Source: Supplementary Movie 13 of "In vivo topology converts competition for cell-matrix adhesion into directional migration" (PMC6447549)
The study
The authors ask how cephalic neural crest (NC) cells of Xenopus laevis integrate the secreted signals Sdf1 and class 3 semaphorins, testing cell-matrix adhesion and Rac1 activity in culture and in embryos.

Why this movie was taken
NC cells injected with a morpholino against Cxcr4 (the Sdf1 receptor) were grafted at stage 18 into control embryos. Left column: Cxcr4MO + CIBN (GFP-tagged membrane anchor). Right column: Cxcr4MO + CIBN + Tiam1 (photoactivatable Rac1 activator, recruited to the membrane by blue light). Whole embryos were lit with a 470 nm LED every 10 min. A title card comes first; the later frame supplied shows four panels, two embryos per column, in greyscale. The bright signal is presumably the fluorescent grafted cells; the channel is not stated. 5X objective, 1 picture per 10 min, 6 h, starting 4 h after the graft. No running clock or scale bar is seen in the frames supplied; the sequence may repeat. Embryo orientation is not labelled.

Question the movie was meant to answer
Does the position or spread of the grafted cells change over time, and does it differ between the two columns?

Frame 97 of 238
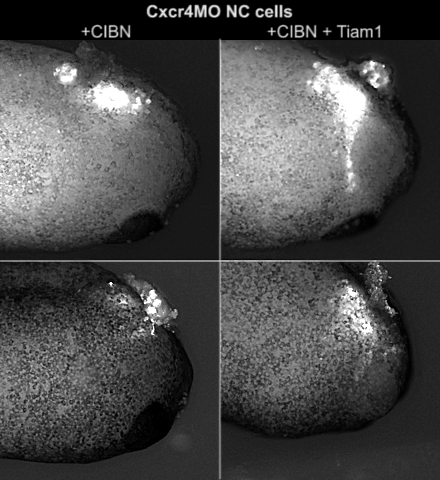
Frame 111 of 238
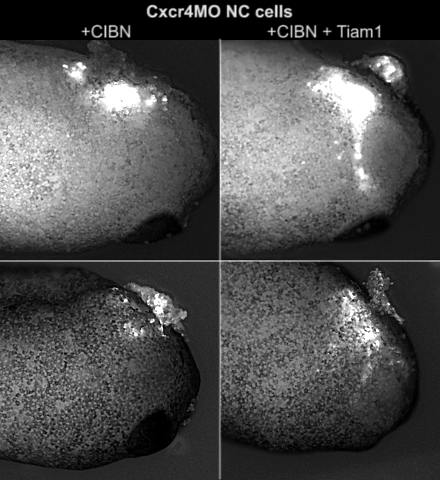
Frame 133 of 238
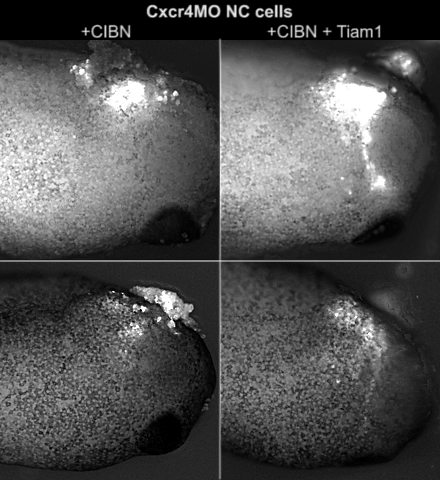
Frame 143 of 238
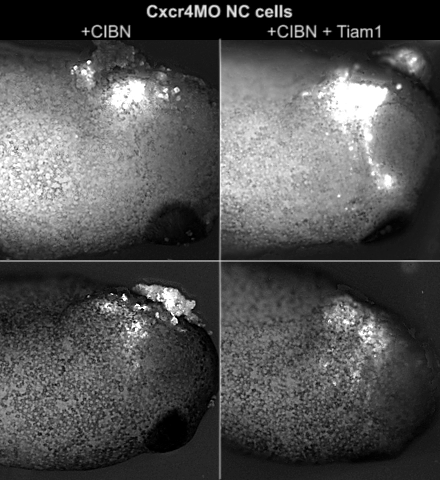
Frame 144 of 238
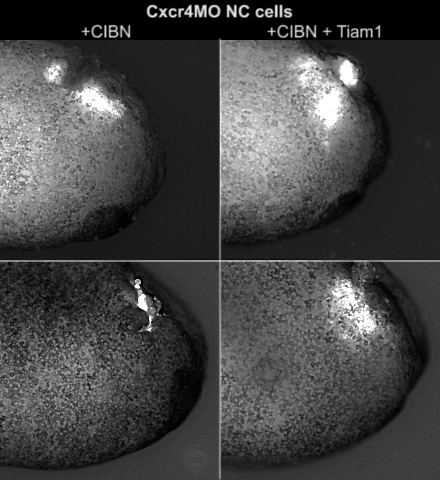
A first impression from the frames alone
Isolated crest cells advance ventrally in tandem and pass the level of the stalled eye stream. Frames show two small spots, with a fainter one ahead, appearing behind the eye stream. They descend side by side with fairly constant spacing and no visible bridge of labelled cells. They pass the level of the stream tip while that tip keeps its distance from the cement gland. Established: Xenopus crest guidance is usually described as collective and contact-dependent, and Sdf1 attraction needs Cxcr4. Inference: these apparently isolated Cxcr4-depleted cells, with Rac1 presumably activated all around, still keep a direction. Host confinement, contact with unlabelled host crest, or another cue could supply it, and the loss of contact with labelled neighbours did not stop them.

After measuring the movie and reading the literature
Scattered crest cells descend behind the eye
In one of two frog embryos given crest cells that lack the Sdf1 receptor and carry a light-driven Rac1 activator, three small labelled spots travel steadily down the side of the head behind the eye, along what looks like the normal second-stream route, and the paper's own figure already points arrows at this scattered column.

First, the limits. Whether these cells are alone, and what steers them, cannot be tested: host crest is unlabelled, imaging is 5X through pigment, and there is no unlit Tiam1 graft. The pattern is 3 spots in 1 of 2 Tiam1 hosts, and the three passes of the file are one sequence.

Cranial crest leaves the dorsal head in ventral streams, the first around the eye and the next behind it. The grafted cells lack Cxcr4 and so cannot read Sdf1; in the right column they carry a light-recruited Rac1 activator. The first reader saw small spots behind the eye stream descend together and overtake its tip.

That is there. The spots move ventrally at 3.1-3.3 pixels per 10 minutes while skin stays nearly still vertically. The same tracker makes false tracks in bare skin at a loose threshold, but none at a strict one where the upper spot still travels 48 pixels; the middle spot is secure to frame 127, and the faint leader is weakest. The eye-stream tip stays 22-26 pixels from the cement gland in frames 99-129, and the spots end 6-15 pixels beyond its level. Spacing is only roughly constant. No labelled bridge is seen at frames 115 and 121, when the same test does detect the eye stream; a thin, deep or unlabelled one is not excluded.

The likely meaning is ordinary. In the one control graft of Movie 1, a dense second stream occupies this place, starts later, and descends from y 155 to 196 while the eye stream stands at 199-201. It draws almost level but does not pass, so the small overshoot here is not matched by that control. The spots leave the graft in sequence along one path, with more behind: probably the thin front of a partly rescued second stream. The other Tiam1 host sends cells behind the eye but less far, and 1 of 2 CIBN-only hosts does so late, so these four embryos do not make it specific to Rac1. Following leftover host crest is a live alternative: grafted crest joins host streams by co-attraction (PMC3272547), although the host explant is removed first.

The paper already shows it. Fig. 9g is the last picture of this embryo with arrows on the scattered column, and the text concludes that head organisation can give direction. What is left is descriptive: speeds, overtaking and apparent isolation in one embryo. Incidentally, the t0 stills of Fig. 9f and 9g look exchanged.

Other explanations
(1) Contact with or co-attraction to unlabelled host crest, about 0.3 as a contributor (can coexist with the best reading). For: grafts beside host crest join host streams; co-attraction reaches about 100 um in vivo (PMC3272547). Against: Methods say an explant is first taken out of the host; leftovers are my inference. Untestable here.
(2) Direction kept by truly solitary cells, about 0.08. For: A is persistent and no bridge is seen at frames 115 and 121, where the test detects the eye stream. Against: 5X imaging misses thin or deep contacts; neighbours are about 10-25 px (50-120 um) away in file.
(3) Skin drift or surface debris, under 0.03. Against: skin stays nearly still vertically; bright debris appears in single pictures at unrelated places.
(4) Tracking artefact: excluded for A and for B to frame 127; possible in part for L, since loose-threshold skin tracks reach 37 px.
(5) Labelled non-crest cells, e.g. myeloid, about 0.05. Against: they disperse randomly from the cardiac region (PMC7723832); these leave the graft in file.
(6) Dim or deep labelled chain, about 0.15. Not excluded: pigment and depth limit a check, and a check found a raised 99th percentile (30 vs 16) between B and L at frame 127.

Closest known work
NEAREST: PMC6447549 (source, opened): same embryo, same column arrowed, same claim that the environment can give direction without Sdf1 reading. Left as new: only the track speeds, the overtaking of the stalled eye stream, and the lack of a visible bridge, in one embryo.
PMC7723832 (opened, review): says directed NC migration can occur in vivo without CXCR4 signalling if Rac1 is homogeneously activated; not about solitary cells.
PMC2913244 (opened): isolated Xenopus NC cells respond poorly to Sdf1 in vitro and mostly lack Rac1 polarity; transient contacts improve the response; cephalic NC starts cohesive and progressively dissociates into individual cells. Differs: in vitro, Sdf1 gradient.
PMC3272547 (opened): grafted NC join host streams, disperse radially without host NC. Differs: Cxcr4 intact.
PMC4893160 (opened): isolated trunk leader stalls; cranial streams need no leaders. Differs: zebrafish and chick.
Abstract only: PMC8714065, PMC6497294, PMC5728719.

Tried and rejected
Passes treated as replicates: rejected, they are copies. Skin drift: rejected. Straightness at the loose threshold as evidence: rejected after the skin null. Automatic B track after frame 127 drifted to a neighbour; nodes re-read from peaks to frame 135. Tip reading at frame 97 (136) was a threshold failure; cement-gland distances at frames 135 and 141 picked a flank spot and are not used. First Movie 1 front values mixed the streams; replaced by segmentation. Bridge test at frame 131 not used, positive control failed. Corrected from the earlier draft: only A, not all spots, clearly moves less than skin in x; the control second stream approaches but does not pass the eye stream; L passes near frame 119. Searches found no paper on solitary Cxcr4-depleted crest.

